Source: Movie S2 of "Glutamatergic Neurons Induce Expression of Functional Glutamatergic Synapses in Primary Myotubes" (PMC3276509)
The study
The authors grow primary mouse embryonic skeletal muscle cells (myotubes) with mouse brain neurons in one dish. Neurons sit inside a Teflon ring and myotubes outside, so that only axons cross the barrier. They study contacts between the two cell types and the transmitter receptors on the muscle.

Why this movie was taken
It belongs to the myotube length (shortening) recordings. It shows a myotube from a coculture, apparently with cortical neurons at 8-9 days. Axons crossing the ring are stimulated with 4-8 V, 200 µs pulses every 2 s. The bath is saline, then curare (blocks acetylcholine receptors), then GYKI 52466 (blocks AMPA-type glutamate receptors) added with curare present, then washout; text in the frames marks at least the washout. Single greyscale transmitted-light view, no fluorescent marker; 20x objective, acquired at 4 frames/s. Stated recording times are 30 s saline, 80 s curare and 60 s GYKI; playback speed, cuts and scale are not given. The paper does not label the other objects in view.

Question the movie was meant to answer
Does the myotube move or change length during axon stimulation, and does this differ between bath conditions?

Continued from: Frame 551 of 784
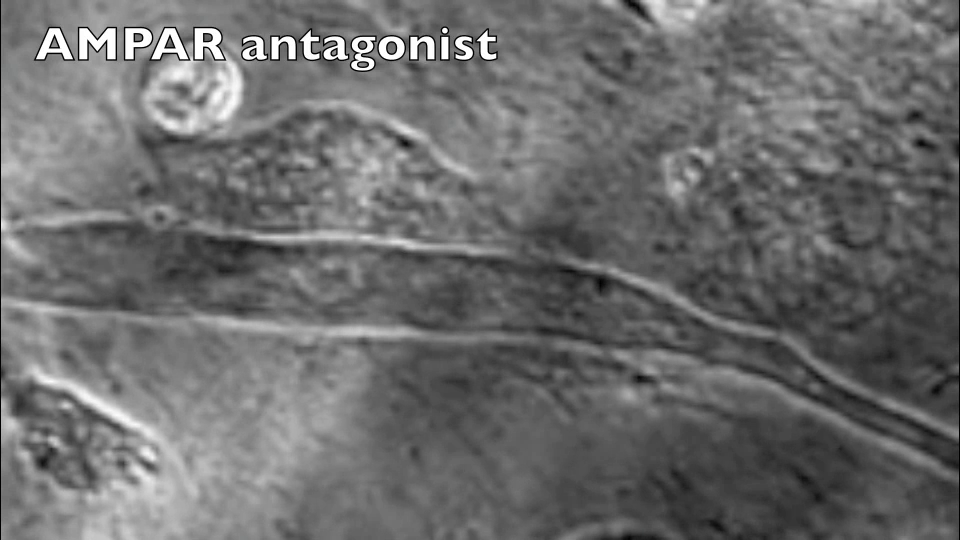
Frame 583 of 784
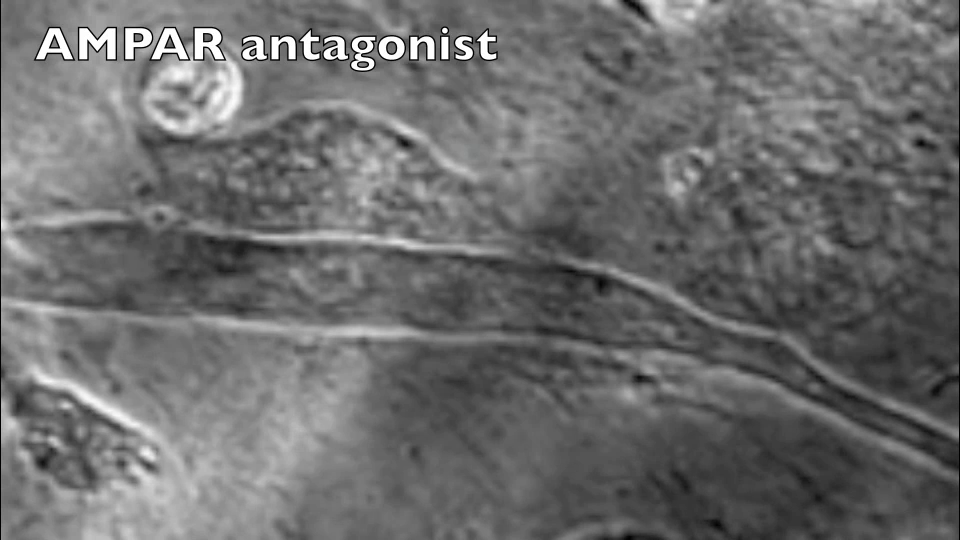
The myotube did not visibly change under the combined acetylcholine and AMPA receptor block. The clip has now run 158 frames, between three and four twitch intervals, without a beat. What movement there is, a slow shift shared by the muscle, its neighbours and the cell below it, is too gradual and too widespread to be contraction. The rounded cell settles slightly further on its own, as a loosely attached cell might.

Resting calcium therefore probably remains low, and the drugs cause neither contracture nor swelling. Compared with the regular twitches seen before, this long silence is a real change in the muscle's behaviour. It is what loss of the AMPA receptor input would produce, with stopped stimulation, quiet neurons and fatigue as the alternatives.

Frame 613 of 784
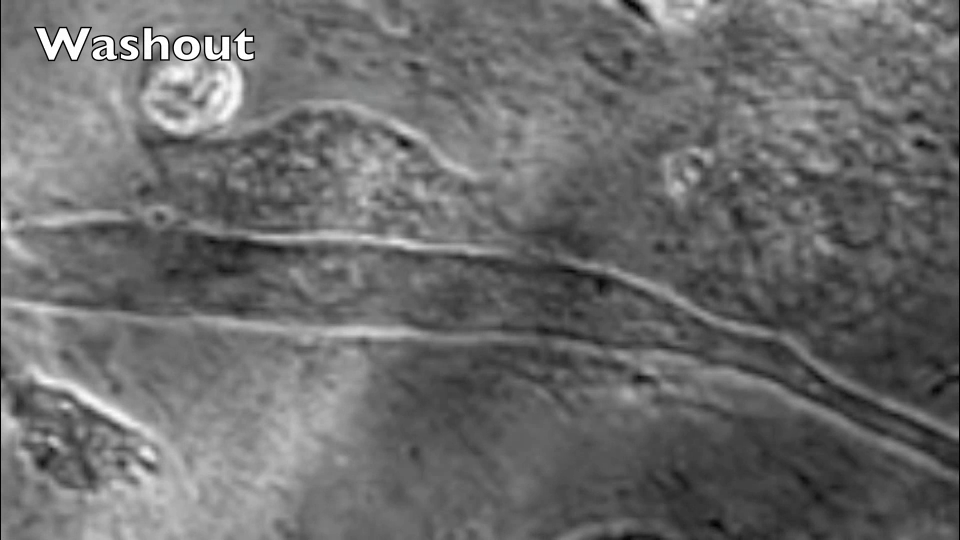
The myotube stays relaxed as the label changes to washout, but it is probably still under the combined receptor block. The scene runs through the label change without a jump, and at the two earlier bath changes the label also came before the cut, so true washout footage may not have started yet.

The blocked clip has now lasted 188 frames, more than four twitch intervals, without one twitch. If each interval is 2 s, that is about 8 to 9 s of silence, an excerpt of the stated 60 s recording.

Washout should let curare, a reversible competitor, leave the acetylcholine receptors and GYKI leave the AMPA receptors. Both drugs would leave together, so recovered twitching would show that muscle and axons still work without saying which receptor carried the signal. The continued stillness here is not failed recovery.

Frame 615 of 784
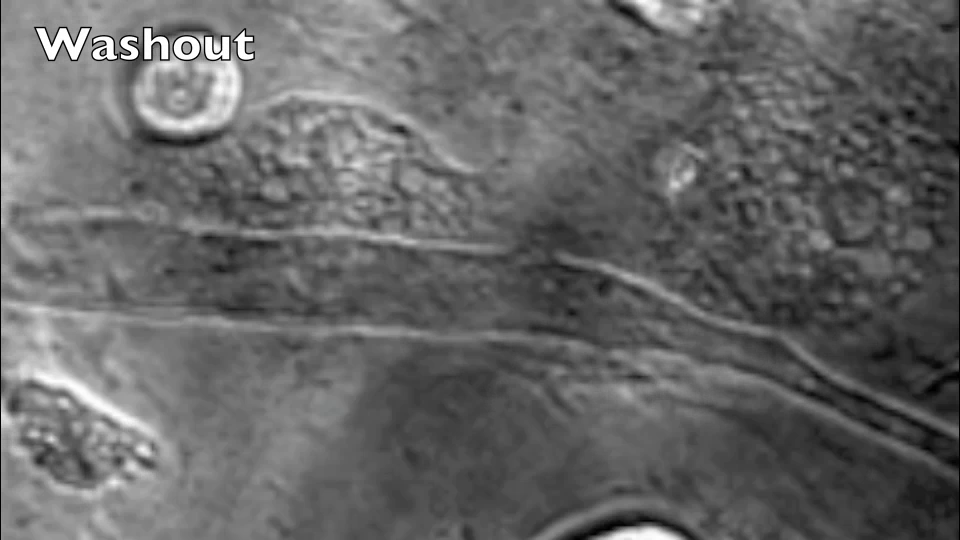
The clip shown for washout begins here, and the myotube enters it intact, relaxed and at its former length and width. The whole scene shifts in one step with a change of focus: vacuoles in the granular neighbours sharpen, the rounded cell looks different, and a bright rounded body reappears at the lower border. A twitch would not do all this, so it is a cut, and the preceding washout-labelled images still showed the blocked period.

The view now matches the opening of the curare clip almost exactly, in the muscle and in the freely placed rounded cell alike. Returning so precisely after two solution changes would be surprising; the earlier footage may simply be shown again. The ring-like body has faded and the spur in the broad end is visible again, as expected from the focal plane, and the neighbours' vacuoles need no swelling to explain them.

The muscle shows no contracture or collapse. Differences across the cut cannot count as recovery; that depends on whether it twitches.

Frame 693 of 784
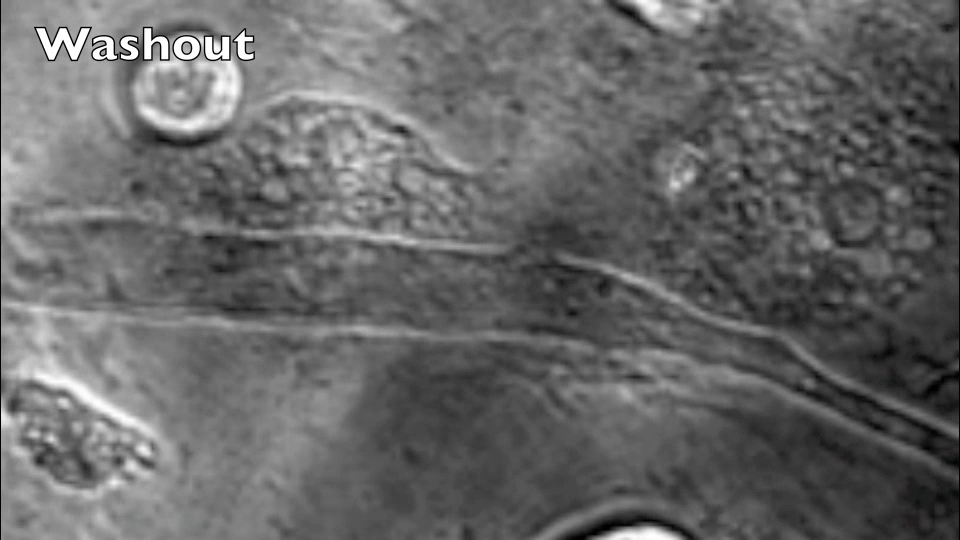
The myotube twitches again under the washout label, twice and at full strength. The taper slides toward the narrow end by about one-twentieth of the tube's width, pulls the granular neighbour after it and relaxes within about 10 frames; the peaks are 42 frames apart, the same rhythm as in saline. Taken at face value, removing the drugs restores the link from stimulus to contraction, so the preceding silence was reversible block rather than rundown, detachment or death of the muscle. It would not show which of the two drugs mattered, because both leave together.

The evidence is weaker than it looks. These images follow the saline and curare footage step for step, in twitch spacing, in the rounded cell's slow wandering and in the faint texture between twitches, whereas the blocked clip shares none of this. The footage therefore seems to have been reused, and this return of twitching cannot stand as an independent recording of recovery.

The neighbours' vacuoles keep their size, so they are not visibly swelling.

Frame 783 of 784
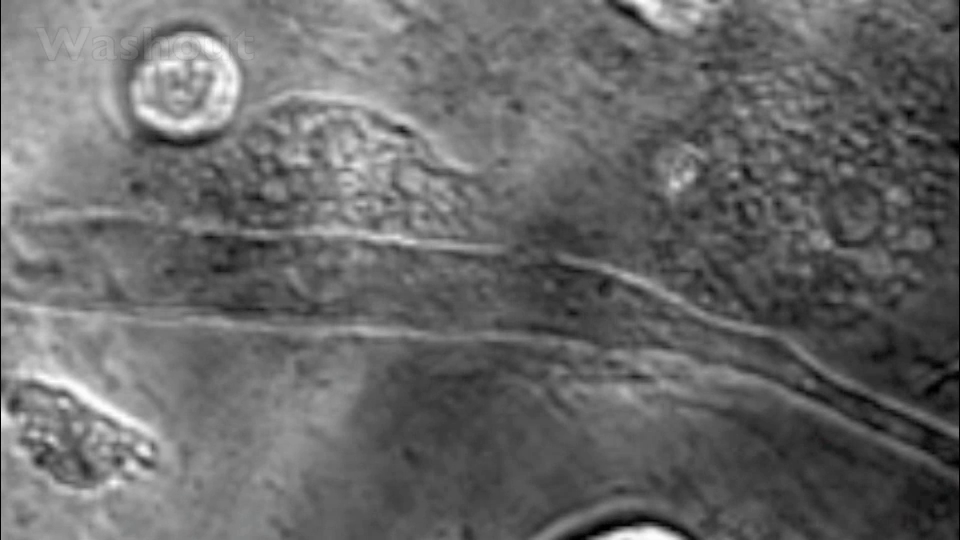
The myotube twitches twice more under the washout label, as strongly as before, and ends the recording relaxed. Each time the taper is drawn toward the narrow end, the neighbouring cell and the fine strands on the lower flank move with it, and the muscle recoils to its resting length. The rhythm is unchanged at about 44 frames, so the drive neither fades nor speeds up, and there is no contracture.

As labelled, the sequence is clear: regular twitches in saline and in curare, weaker ones when the AMPA blocker is announced, none in the separate blocked clip, and full twitches on washout. This is what excitation through AMPA receptors would produce, with acetylcholine receptors unnecessary.

These images again coincide with the earlier curare-labelled ones up to the last frame, so the movie contains one twitching recording shown under three labels and one still recording. It illustrates the pattern, but it does not itself supply separate measurements for curare or recovery.

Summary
In muscle generally, transmitter opens receptors, the membrane depolarises, stored calcium is released, and actin and myosin shorten the cell. Here the myotube twitches regularly: four times in saline (peaks at frames 11, 53, 97 and 141), four times at full strength under the curare label (179, 221, 265, 309), twice at about half size as the AMPA blocker label appears (353, 395), never in the clip that follows (425–613), and four times at full strength under washout (623, 665, 709, 753).

Each twitch draws the contents of the taper toward the narrow end by about one-twentieth of the tube's width, tugs the neighbouring cells, and is largely over within 10–12 frames. The taper shortens locally by roughly 1%; both ends leave the view, so whole-cell shortening cannot be measured. Twitches come every 42–46 frames. If that is the 2 s stimulus, the movie plays about 22 frames per real second, and the sections are excerpts of roughly 8, 11, 9 and 8 s.

The recording jumps at frames 171, 425 and 615, with a small join at 151. Labels change before the main jumps.

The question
Yes. The myotube moves during stimulation, and the movement differs between bath conditions as labelled: equal in saline and curare, absent with curare plus GYKI, and back on washout. This pattern fits AMPA receptors driving the muscle without acetylcholine receptors. Elsewhere, muscle reinnervated by glutamatergic brain axons became insensitive to nicotinic blockers but sensitive to AMPA blockers (PMC6770210). The stillness is convincing: any movement of the taper in the blocked clip is below about a tenth of a normal twitch for more than four intervals.

The movie alone is weak proof. The saline, curare and washout sections coincide image by image, down to the faint texture between twitches, so one twitching recording appears under three labels. The silent clip is the only distinct one. Stimulation is not visible, so silent axons or fatigue could also explain the silence, and GYKI may act on the neurons.

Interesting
1. The same footage seems to serve as saline, curare and washout. I have high confidence in the match, and none about why; an editing choice for illustration is possible. The companion calcium movie also repeats what looks like one identical cycle in saline, curare and early washout. The original time-stamped recordings with stimulus markers would settle which bath is shown.

2. Two half-sized twitches accompany the AMPA blocker label while the rhythm is kept. Partial receptor block would do this, but sparse sampling, fatigue or a label laid over curare footage could too. My confidence in the smaller movement is high, in the drug explanation low. Faster imaging with graded GYKI doses, plus vehicle, would test it.

3. Movement is greatest at the start of the taper, where fine strands lie along the lower flank and travel with the muscle. The taper may hold the best-organised sarcomeres, or be less firmly attached, or lie near an axon contact; I have low confidence in any of these. Calcium imaging to find where each response starts, then staining the same cell for sarcomeres, axons, acetylcholine receptors and AMPA receptors, would separate them.

